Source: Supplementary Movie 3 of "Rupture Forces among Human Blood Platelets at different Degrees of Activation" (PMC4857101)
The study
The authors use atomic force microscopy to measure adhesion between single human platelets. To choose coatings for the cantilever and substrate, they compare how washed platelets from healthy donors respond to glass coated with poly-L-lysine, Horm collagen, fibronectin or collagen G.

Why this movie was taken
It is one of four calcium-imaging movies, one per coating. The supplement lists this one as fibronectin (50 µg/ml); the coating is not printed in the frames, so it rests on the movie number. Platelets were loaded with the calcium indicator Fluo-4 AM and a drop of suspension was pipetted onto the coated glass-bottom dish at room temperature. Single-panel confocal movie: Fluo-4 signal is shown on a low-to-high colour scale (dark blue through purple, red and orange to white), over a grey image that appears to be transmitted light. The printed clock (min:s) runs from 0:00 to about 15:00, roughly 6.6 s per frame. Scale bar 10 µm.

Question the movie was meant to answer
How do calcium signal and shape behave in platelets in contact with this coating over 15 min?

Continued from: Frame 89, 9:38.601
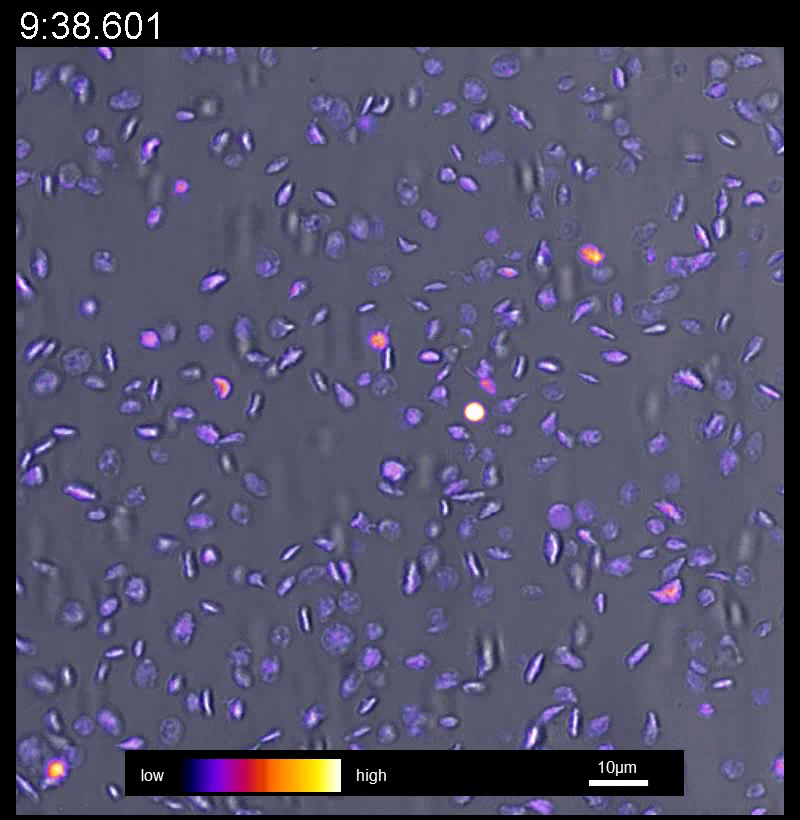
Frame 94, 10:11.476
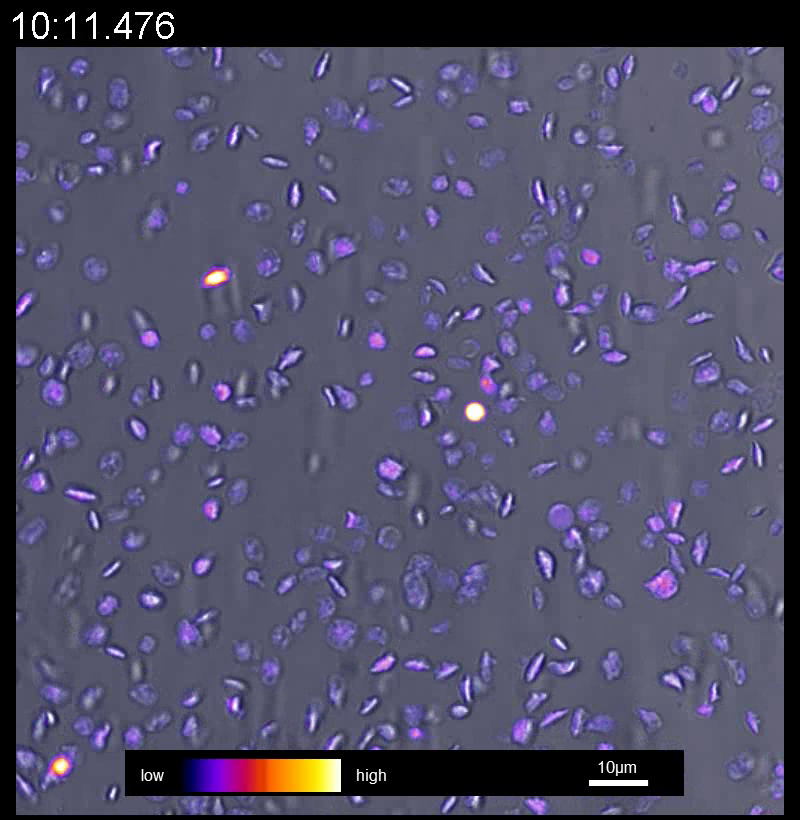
Store release keeps appearing in scattered platelets on fibronectin, and several of the responders become compact as their calcium falls. The newest is an elongated platelet at upper left, which sits with low to moderate Fluo-4 signal until 10:04 and nearly saturates by 10:11 with little change in outline, so tilting cannot easily explain the jump.

An oval cell in the lower left quarter rises by 9:45 and is still bright but narrow at 9:58. It then fades and ends small, about 3 µm away, so a calcium rise still does not secure anchorage. The crescent-shaped cell and the oval at upper right also end smaller and rounder, the latter after a plateau of roughly 15–20 s. Calcium-driven actomyosin contraction could explain this, although reorientation remains possible.

The spiky platelet left of the sphere declines through a weak shoulder at 9:51, about half the height of its 9:32 peak, and is low by 10:11; this looks like slow or uneven clearance rather than a full new cycle. It keeps its thin process throughout. The irregular left-hand cell shows no new peak. The half-moon cell becomes a broad polygon but shifts again, and most platelets stay low.

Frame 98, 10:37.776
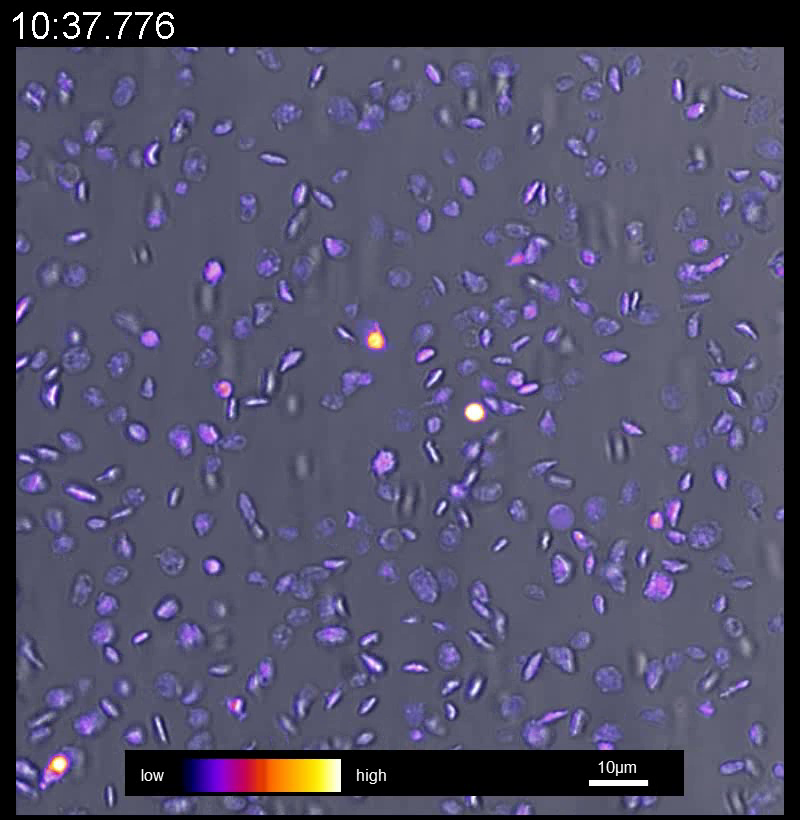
Calcium responses on fibronectin remain staggered pulses in single platelets, and clearance usually takes longer than onset. The elongated upper-left cell loses most of its Fluo-4 signal over about 20 s and ends as a short, upright oval. The former crescent below it, now a small compact body, saturates again at 10:18, about 53 s after its first pulse, and decays in place to a moderate level, so it has joined the repeaters. Fast store release followed by slower SERCA and plasma-membrane pumping would explain this shape, with some calcium entry perhaps stretching the decay.

The spiky platelet up and left of the sphere sits at a low level from 10:11, then climbs steeply by 10:37. Because it was already compact, rounding cannot explain this rise. Its thin process stays extended while calcium is low and lights up with the pulse, so a protrusion can be kept without high calcium.

The polygonal cell now stays within about 1 µm of its site with its calcium still moderately raised. Its anchorage may be improving, although it has not broadened. A teardrop-shaped platelet right of the sphere also stays put at low signal, so adhesion does not require sustained high calcium.

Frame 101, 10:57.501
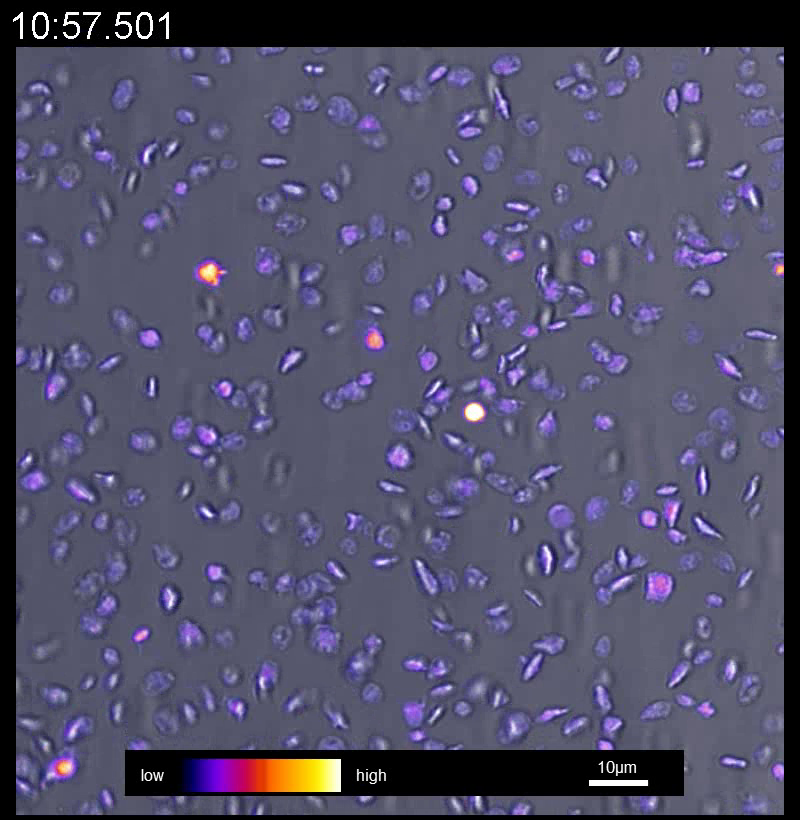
Repeated store release without lasting calcium loading remains the main response on fibronectin. The upper-left platelet that had faded to a short, upright oval stays fairly low at 10:44, then nears saturation by 10:50. It holds that level at 10:57 as its outline turns pointed. Its last peak was around 10:11, so its stores probably refilled in about 40 s; actin remodelling may be forming the points.

The compact cell above and left of the sphere instead fades to about half over 20 s. A small cell above the polygonal platelet peaks around 10:44 and has largely recovered by 10:57, while the elongated platelet beside it rises only slightly. Such weak spread could reflect a little released agonist or coincidence. A spindle in the lower left quarter fires for under 20 s, and a cell at the far right edge fires strongly at 10:57, about half a minute after a weaker rise.

The polygonal cell again stays put with moderate calcium, supporting improved anchorage without spreading. The lower-left cell, back at saturation, eases again by 10:57; such returns make complete loss of clearance less likely there.

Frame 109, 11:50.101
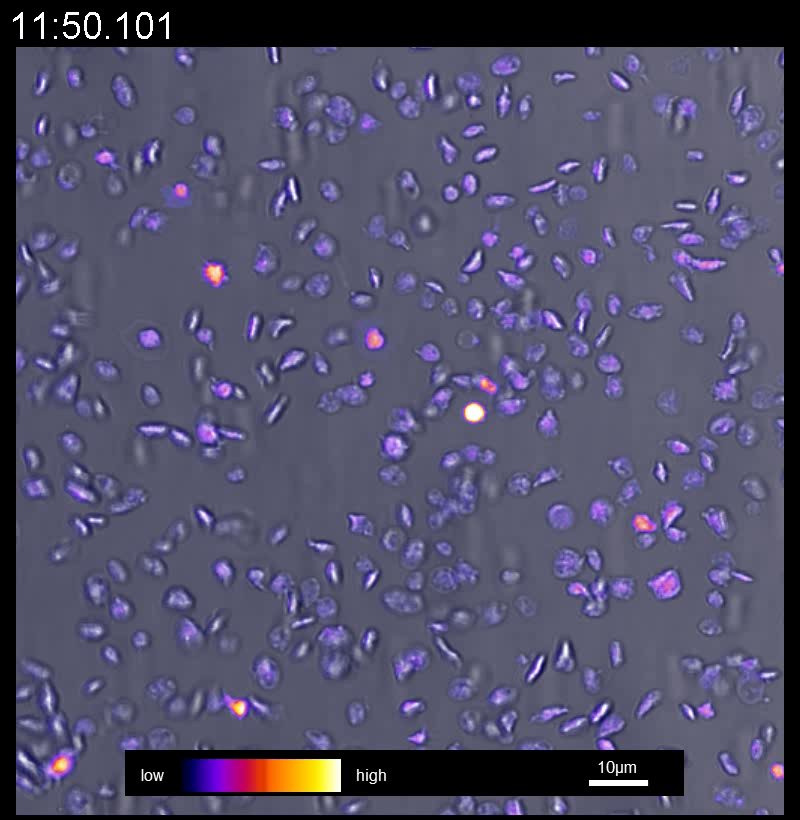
Some platelets on fibronectin now hold calcium high for longer, and two earlier responders are starting to spread. The upper-left platelet stays bright for about a minute after its last onset, with one dip at 11:10, and becomes spiky all round. My view of that cell as a repeated pulser without lasting loading needs revising: overlapping releases, probably with store-operated entry, are sustaining the signal, and filopodia form meanwhile.

The irregular left-hand cell, quiet since its 9:05 pulse, keeps a compact body but has gained a thin, pale sheet with a sharp outer rim. The small spiky cell at upper left, which fires weakly again at 11:17–11:23, shows a one-sided skirt that carries Fluo-4; its square edge is compression. Both had pulsed for minutes before. This would fit Rac-driven lamellipodia around a central granulomere.

Pulsing continues elsewhere. The compact cell above and left of the sphere is low by 11:23 and peaks again around 11:43. The cell beside the sphere and the small cell above the polygonal platelet both peak near 11:30, but about 35 µm apart, so coincidence is likelier than shared agonist. The polygonal platelet shifts only about 1 µm, and most others stay low and mobile.

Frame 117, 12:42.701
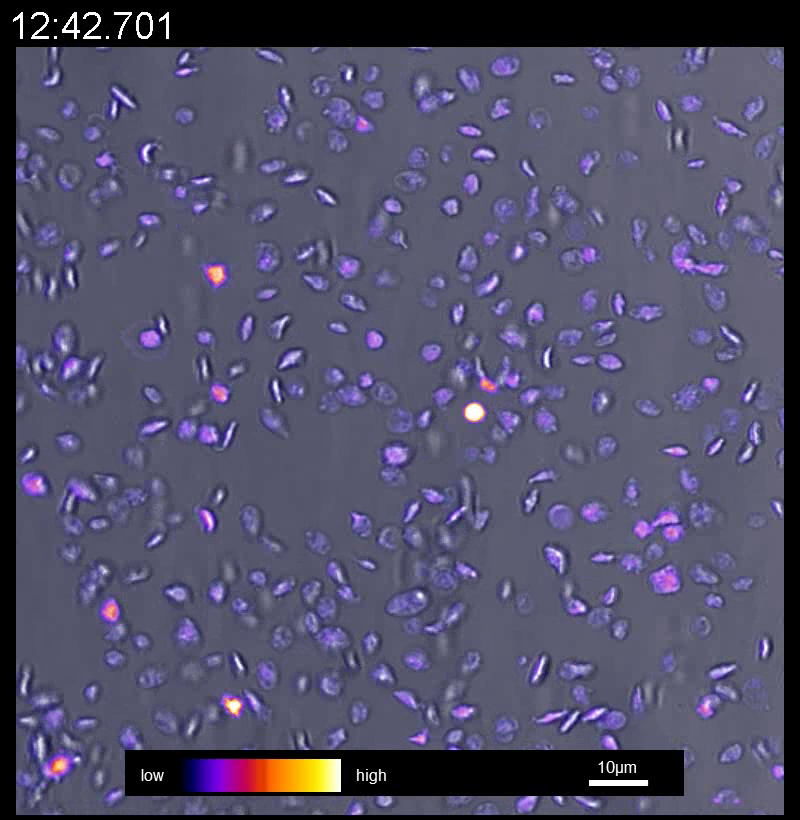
Calcium release now lights up a spread platelet. The left-hand cell, low through 12:09, saturates at 12:16 and largely clears by 12:29. During the pulse Fluo-4 fills its whole thin sheet, about 9 by 7.5 µm around a body of roughly 4 µm, and the sheet dims with the body. The equally saturated sphere has no such skirt, so this is not glare; the sharp rim and quick clearance favour a lamellipodium over a bleb or a leak. The sheet was there before this pulse but came after minutes of oscillation, so earlier releases may have helped integrin–Rac signalling to build it. The upper-left cell's skirt dims along with its signal.

The spiky upper-left platelet dips to a fairly low level by 12:09, saturates again at 12:16 and remains high, with fewer, blunter points. Renewed release with continuing calcium entry would fit, with some filopodia perhaps retracting. The former crescent fires again at 12:03 and is rising once more at 12:42.

A bright cell near the bottom left fades by 12:09 and fires again at 12:42, about 50 s later, probably after refilling its stores. Another platelet above it becomes bright by 12:36. The polygonal cell stays anchored without spreading, and most others remain low.

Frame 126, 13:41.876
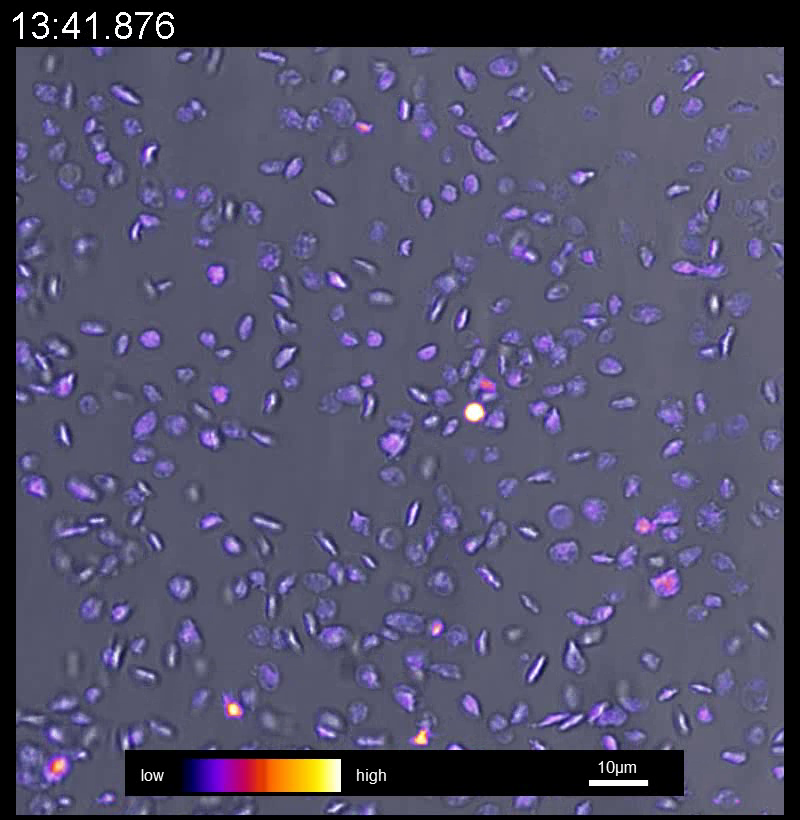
Long calcium elevations on fibronectin can still end, while short, recurring store release continues elsewhere. The upper-left platelet keeps its Fluo-4 signal high until about 12:50, falls to about half by 13:02, is fairly low by 13:22 and ends with a smoother, compact outline. Clearance has probably overtaken calcium entry, and the reversal argues against irreversible procoagulant conversion. The former crescent below it saturates at 12:49, about 46 s after its previous pulse, and decays over roughly half a minute without leaving its site. The small upper-left cell also fires again at 13:15, and its skirt brightens with it.

The cell low on the left that fired at 12:42 dims to a low level by 13:22 and is saturated again at 13:28, close to its earlier 50-second interval, then stays high. The cell touching the sphere also returns to a peak at 13:28–13:35, as expected if SERCA refills stores between pulses.

The left-hand platelet's sheet is only a very faint outline by 13:41, and its body remains in place. With calcium this low, so thin a sheet would be hard to see, so retraction cannot be inferred. The polygonal cell stays anchored without broadening, and most platelets remain low and unspread.

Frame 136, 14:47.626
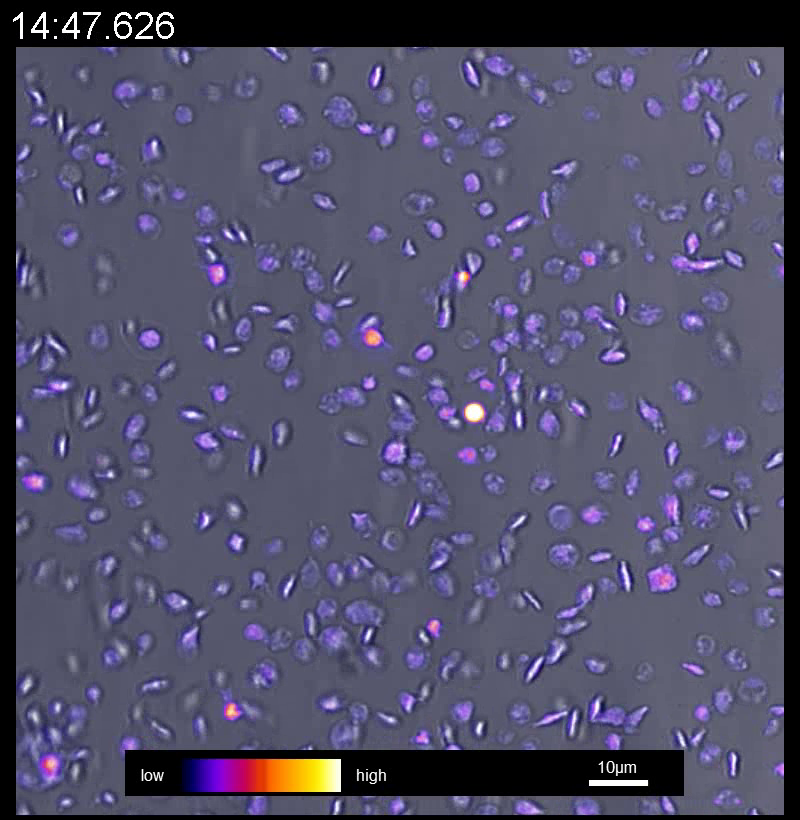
Even near 15 minutes, fibronectin is still drawing calcium responses from single platelets, mostly from known repeaters, and here one reveals spreading. The compact platelet up and left of the sphere, low through 14:01, fires by 14:08 and stays mostly high to 14:47. Its Fluo-4 then shows a thin, rayed sheet and a pointed process around a fixed body. Store release prolonged by entry could drive this protrusion, though brighter dye may simply reveal a thin margin that was already there. The left-hand platelet's pale rim is visible again at low signal, so its sheet has persisted.

The lower-left cell, almost always bright since 5:15, drops to about half the scale at 13:55 and stays there: its calcium clearance has not failed for good. A platelet just below the sphere rises abruptly at 14:41. The small cell above the polygonal platelet peaks at 14:21 and clears by 14:41. The cell touching the sphere peaks around 14:01–14:08 and then declines. The small cell low near the centre fires again at 14:27, about 65 s after its last onset.

The polygonal cell holds its site and moderate calcium without broadening. Most platelets remain low, unspread and often mobile, so this surface supports sparse, unsynchronised activation.

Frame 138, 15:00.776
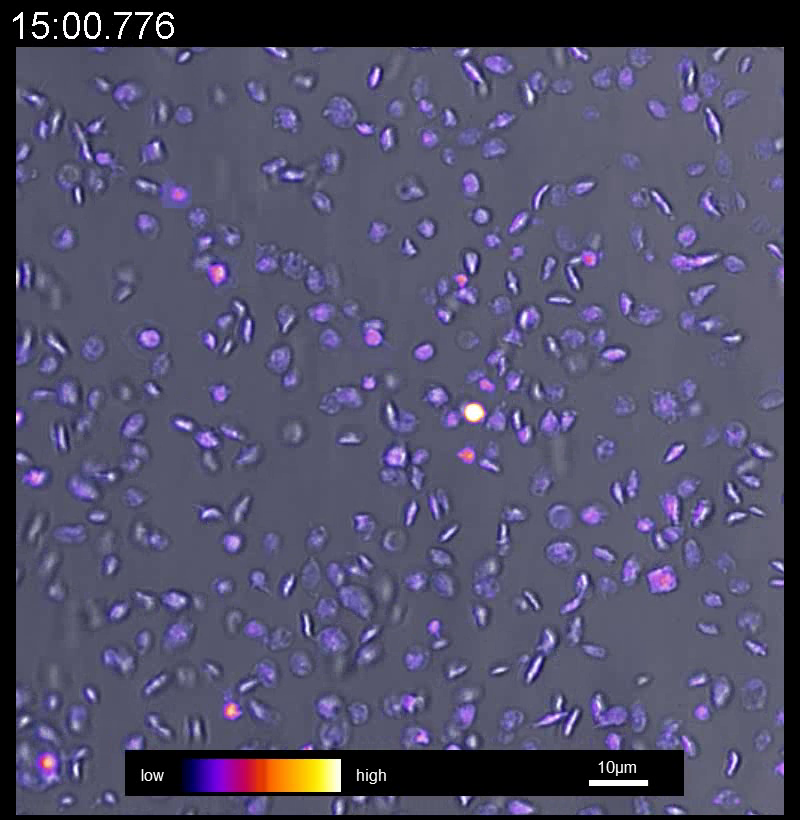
Fluo-4 reports calcium clearing in some responders and rising in others as recording ends, still without any shared rhythm. The compact platelet up and left of the sphere falls from high to low within 13 s. Its rayed fringe can no longer be made out, but the pointed process remains faintly visible, so the protrusion outlasts the pulse and only its dye signal has gone. A small bright cell above it to the right also fades. The cell just below the sphere, raised since 14:41, becomes slightly brighter at 15:00, and the lower-left cell rises steeply again, probably through fresh store release.

At upper left, the small repeater rises to moderate signal from 14:54 and its skirt lights up with it. The square edge of that skirt comes from image compression, but its return with each calcium rise supports a real thin sheet. The left-hand platelet's rim is also still there at low signal.

A broad, ragged-edged platelet appears right of the sphere at low signal; an elongated cell there may have tipped flat, so its breadth does not prove spreading. The sphere remains saturated and the polygonal cell anchored. Most platelets end low and unspread, so over 15 minutes fibronectin supports weak, sparse activation.

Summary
Resting platelets keep cytosolic calcium low with pumps. In other studies, integrin binding to fibronectin can activate PLCγ2, releasing stored calcium and opening calcium entry, which together with actin remodelling drives shape change. Here, platelets settled until about 10:30, their in-focus number rising roughly fourfold, and most stayed low-calcium discs and spindles. Few kept their place: about 5% stayed within 0.5 µm for a minute early on, and about 17% late. Strong Fluo-4 rises began after 2:30, in single platelets out of step with each other, and no wave crossed the field. In sampled frames only about 1–2% were strongly bright. Some fired once for under 20 s. Others recurred, such as the left-hand cell, at roughly half-minute intervals from 5:30 to 8:00, then at 9:05 and 12:16. Store release and SERCA refilling probably explain this. The spiky upper-left platelet held calcium high for about a minute from 10:50, dipped, fired again at 12:16 and was fairly low by 13:22. The compact sphere stayed saturated from about 3:50 to the end, probably through failed calcium control. Most platelets remained low and unspread at 15:00.

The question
The movie answers the calcium part clearly, if qualitatively: on this surface most platelets stay low for 15 minutes, while a scattered few show brief, repeated or sustained rises. It answers the shape part partly. Most cells keep disc or spindle outlines and some become spiky or angular. A few spread: the left-hand cell laid out a rimmed sheet about 9 by 7.5 µm, and two other repeaters, the small upper-left cell and the compact cell up and left of the sphere, showed thin dye-filled margins. On fibrinogen, another integrin ligand, full lamellipodia also form in only a fraction of platelets (PMC7281675). In the companion movies, most platelets on poly-L-lysine are bright and spread, more respond on Horm collagen than here, and calcium stays sparse on collagen G. With one movie per coating, unknown display settings and a coating known only from the movie number, the ranking is tentative, and it cannot show that fibronectin itself caused these responses.

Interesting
The clearest spreaders had all pulsed repeatedly first. The left-hand cell oscillated from about 4:50, and its sheet was plain by about 11:20. Repeated release may build the sheet, or firm adhesion may drive both. I am confident of the order in that cell, less so in the others, where sheets show mainly when dye is bright. A membrane label with BAPTA loading would test it.

Recurrent responders have their own, changing rhythms, from about 20 s to over a minute. This could reflect differences in IP3 production or store refilling. I am fairly sure of the recurrence but less sure of the intervals, given 6.6 s sampling. Faster imaging with SERCA or IP3-receptor inhibitors, with and without external calcium, would test it.

Two round, stationary platelets differ: the sphere stays saturated, while the smooth cell to its lower right fades steadily from about 5:30 to almost unlabelled at 15:00, without pulses. The first may have lost calcium control; the second may be leaking dye or slowly clearing calcium. Bleaching is less likely, because quiet platelets around it do not fade. This is tentative. Annexin V, a membrane-integrity dye and a calcium-insensitive dye would separate these possibilities.

